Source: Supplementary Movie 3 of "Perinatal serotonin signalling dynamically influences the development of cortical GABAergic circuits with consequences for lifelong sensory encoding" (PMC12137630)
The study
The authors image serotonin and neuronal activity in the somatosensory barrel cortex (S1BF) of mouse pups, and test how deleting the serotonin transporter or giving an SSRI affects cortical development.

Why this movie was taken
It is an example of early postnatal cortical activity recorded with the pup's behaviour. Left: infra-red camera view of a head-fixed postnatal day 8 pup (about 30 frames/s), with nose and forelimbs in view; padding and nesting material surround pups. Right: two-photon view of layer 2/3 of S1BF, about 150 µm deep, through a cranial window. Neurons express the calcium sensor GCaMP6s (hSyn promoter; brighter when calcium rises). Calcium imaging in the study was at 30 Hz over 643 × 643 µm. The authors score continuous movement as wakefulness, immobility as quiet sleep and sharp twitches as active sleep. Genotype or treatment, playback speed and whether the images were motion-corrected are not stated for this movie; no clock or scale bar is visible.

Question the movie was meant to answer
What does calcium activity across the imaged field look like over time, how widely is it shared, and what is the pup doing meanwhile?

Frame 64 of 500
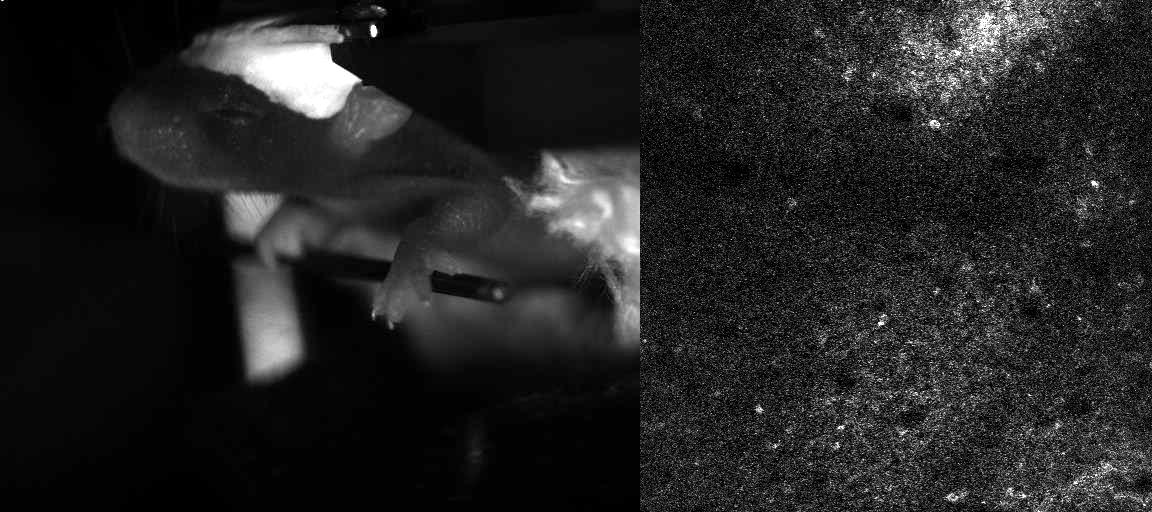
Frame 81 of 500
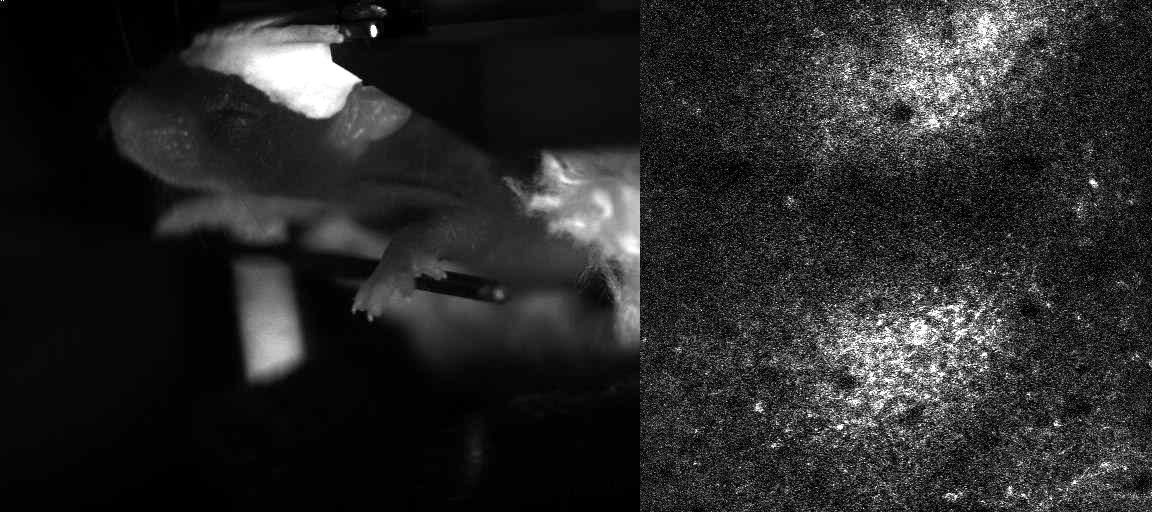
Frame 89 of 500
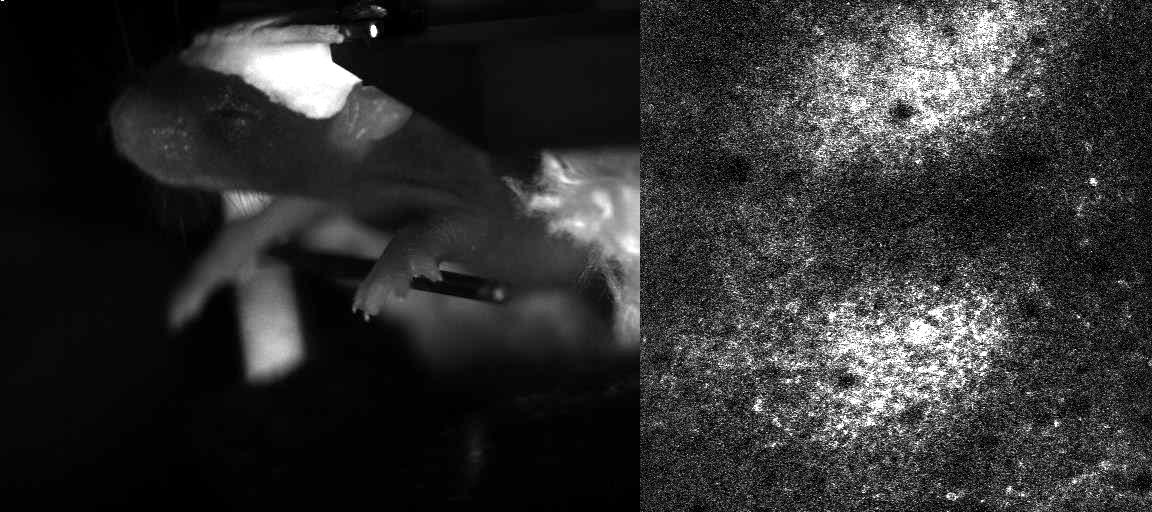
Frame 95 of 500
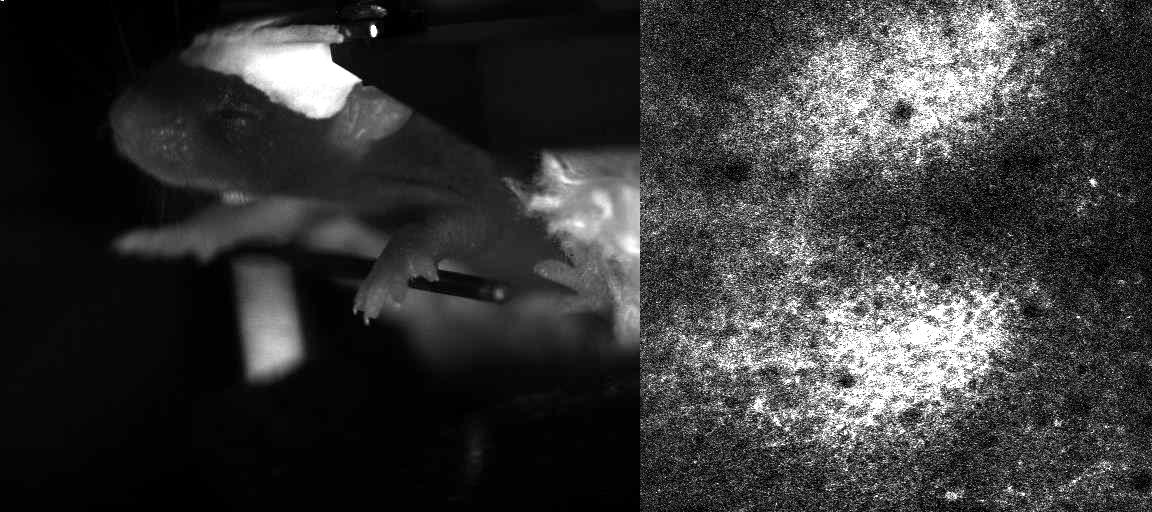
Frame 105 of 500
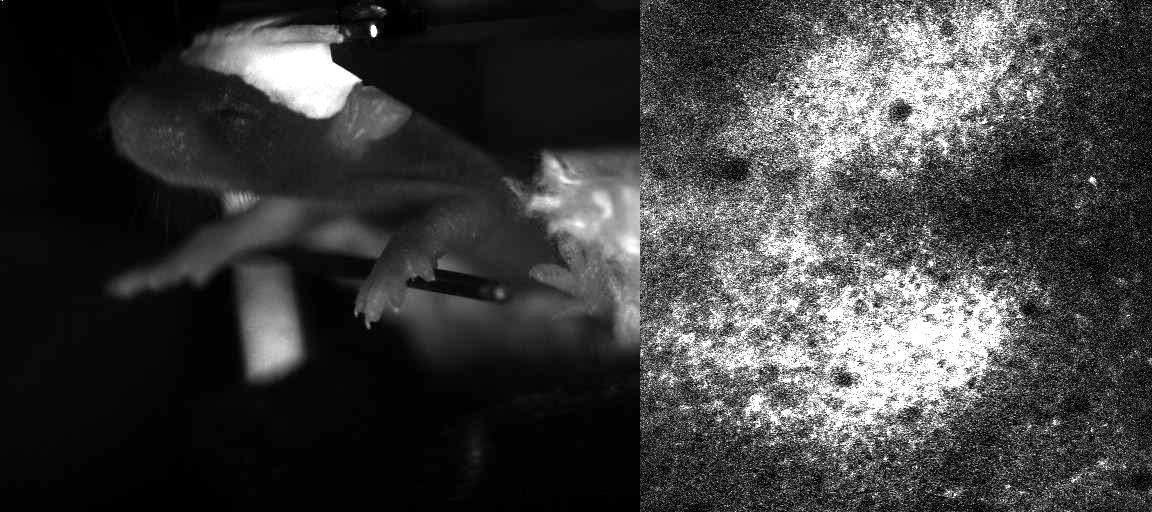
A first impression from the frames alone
The widely shared event is a relay of separately ignited territories, not one synchronous burst. The frames show successive onsets at about 16-20, 64, 135-147, 187, 252, 259 and 295, each led by a different territory or combination of territories. By 313 about nine-tenths of the field is raised, yet much of that is residual signal from earlier onsets. GCaMP6s decays slowly, so overlapping tails can turn staggered local activity into apparently high participation. I infer that a participation threshold would merge distinct ensembles into one H-event, so a change in offset time or sensor decay could pass for a change in synchrony. For a study comparing genotypes or SSRI treatment, this matters more than the peak fraction.

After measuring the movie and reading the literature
One brain event: staggered patches plus broad surge
In one mouse pup, one brain event labelled 'highly synchronous' turns out to be several patches lighting up at different times around one broad, fast surge, and the slow calcium sensor makes them look jointly active near the end.

Early cortex shows small local events and large ones that recruit nearly every cell. This movie is the paper's example of a large one. The first reader saw a relay of patches and inferred that scoring merges them. The first half holds for this one event; the second is only partly supported.

Against the claim first: in raw traces a single stage is enough. Between frames 62 and 125, 84% of 795 soma-sized regions rise, and 80% are raised by frame 90. At frame 89 the neuropil-corrected simultaneous rise is 41%, four times the shuffle maximum of 11%. The event would pass an 80% threshold without its later stages. Only after subtracting part of the local neuropil does the surge drop to 71% and the threshold wait until 255; the authors do not subtract neuropil.

What stands: the event is composite. Five focal patches about 110-140 um across rise at about 20, 64, 135-145, 252 and 295, in different places, while older patches fade. Two early patches expand and their fronts meet between them at about 96-100. Frames are not duplicated and drift is small.

The slow-tail argument holds late. At 313, 96% of regions are raised, but 58-75% of their signal would remain from one second earlier and only 11-14% owe more than half to new rise (11-29% after neuropil subtraction). At 100 the residual is 12-15%. Decay and continued firing cannot be separated here.

Movie 2 shows the same field, so I pooled both as a longer baseline and applied the paper's rule. The main event scores 96% as one event of 357 frames; Movie 2's isolated ignitions score 15-28%. On Movie 2's own baseline they score 43-89%, so labels depend on baseline. The rule thus joins stages into one long event and lifts participation from about 85% to 96-98%; it does not create the label. Only 2 of 8 stages matched a Movie 2 patch, not significant after correction.

The figures on H-events (2, 3, 6) and supplements S2, S5, S10 and S11 show averages, durations and frequencies, never order within an event; reviewers were told knockout events are 'more fragmented'. Local columns, patchwork and waves are known, and cumulative participation is used elsewhere. What is left is the order of stages in one event. Cause, column identity and any bias in genotype or SSRI results are untested.

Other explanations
(1) One main synchronous burst plus smaller additions: strongly supported for the high-participation label (84% of ROIs in one stage); it fails as a description of the whole, because five later or earlier focal onsets are separate. (2) Brightness, focus or motion artefact: about 0.05 overall; rises are focal while other areas fall. Limb movement peaks at 256-285 with small image shifts, so the faint 257 stripe may be partly motion (about 0.25). (3) Neuropil light inflating joint recruitment: real; it lowers peak simultaneous rise from 70% to 41%, or 21% with full subtraction. (4) Continued firing instead of sensor tail: not excluded. With tau 60 about 30% of tiles still need drive at 310, and the decay estimate comes from the same population (61-63 frames; isolated Movie 2 events about 50-90, one truncated at 142).

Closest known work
Nearest opened: PMC12364939, review of barrel-cortex development: local columnar domains, multi-column and wave-like activity by P7, patchwork activity at P4/5. Same ingredients; left as new is only the frame-by-frame order inside one event scored H. PMC7963484: V1; H/L types first separated by amplitude and jitter, H-events treated as near-simultaneous and without topographic information; this event has topographic stages as well as a near-simultaneous surge. PMC6775252: V1 Fmr1 KO; network event is activity over consecutive frames with gaps under 15, participation sums active cells, so cumulative scoring is already in use; cut-offs of 70-90% made no difference there. PMC5780442: neonatal rat; gamma synchronizes single barrels, spindle bursts couple neighbours; evoked electrophysiology. PMC8528153: interneuron percent coactive. PMC7537946 (assemblies) could not be opened.

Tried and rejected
Repeated frames: none. Drift as cause: small, corrected. 'Merging is what makes this an H-event': rejected for raw traces, since one stage recruits 84% and the 80% line is crossed at frame 90; survives only with neuropil subtraction. 'Not synchronous': rejected for 76-105, fourfold above shuffle. Territories reused one-to-one from Movie 2: 2 of 8 windows matched, not significant after correction. Paper rule always separating H from L: Movie 2's last event scores 89% on its own baseline but 22-28% with pooled baseline. Movement as trigger: correlation peaks at 0.64 with movement about 10 frames after the rise, in one event with unknown synchrony, no conclusion. My scattered-burst simulation scoring 100% is noiseless and shows only what the rule permits.

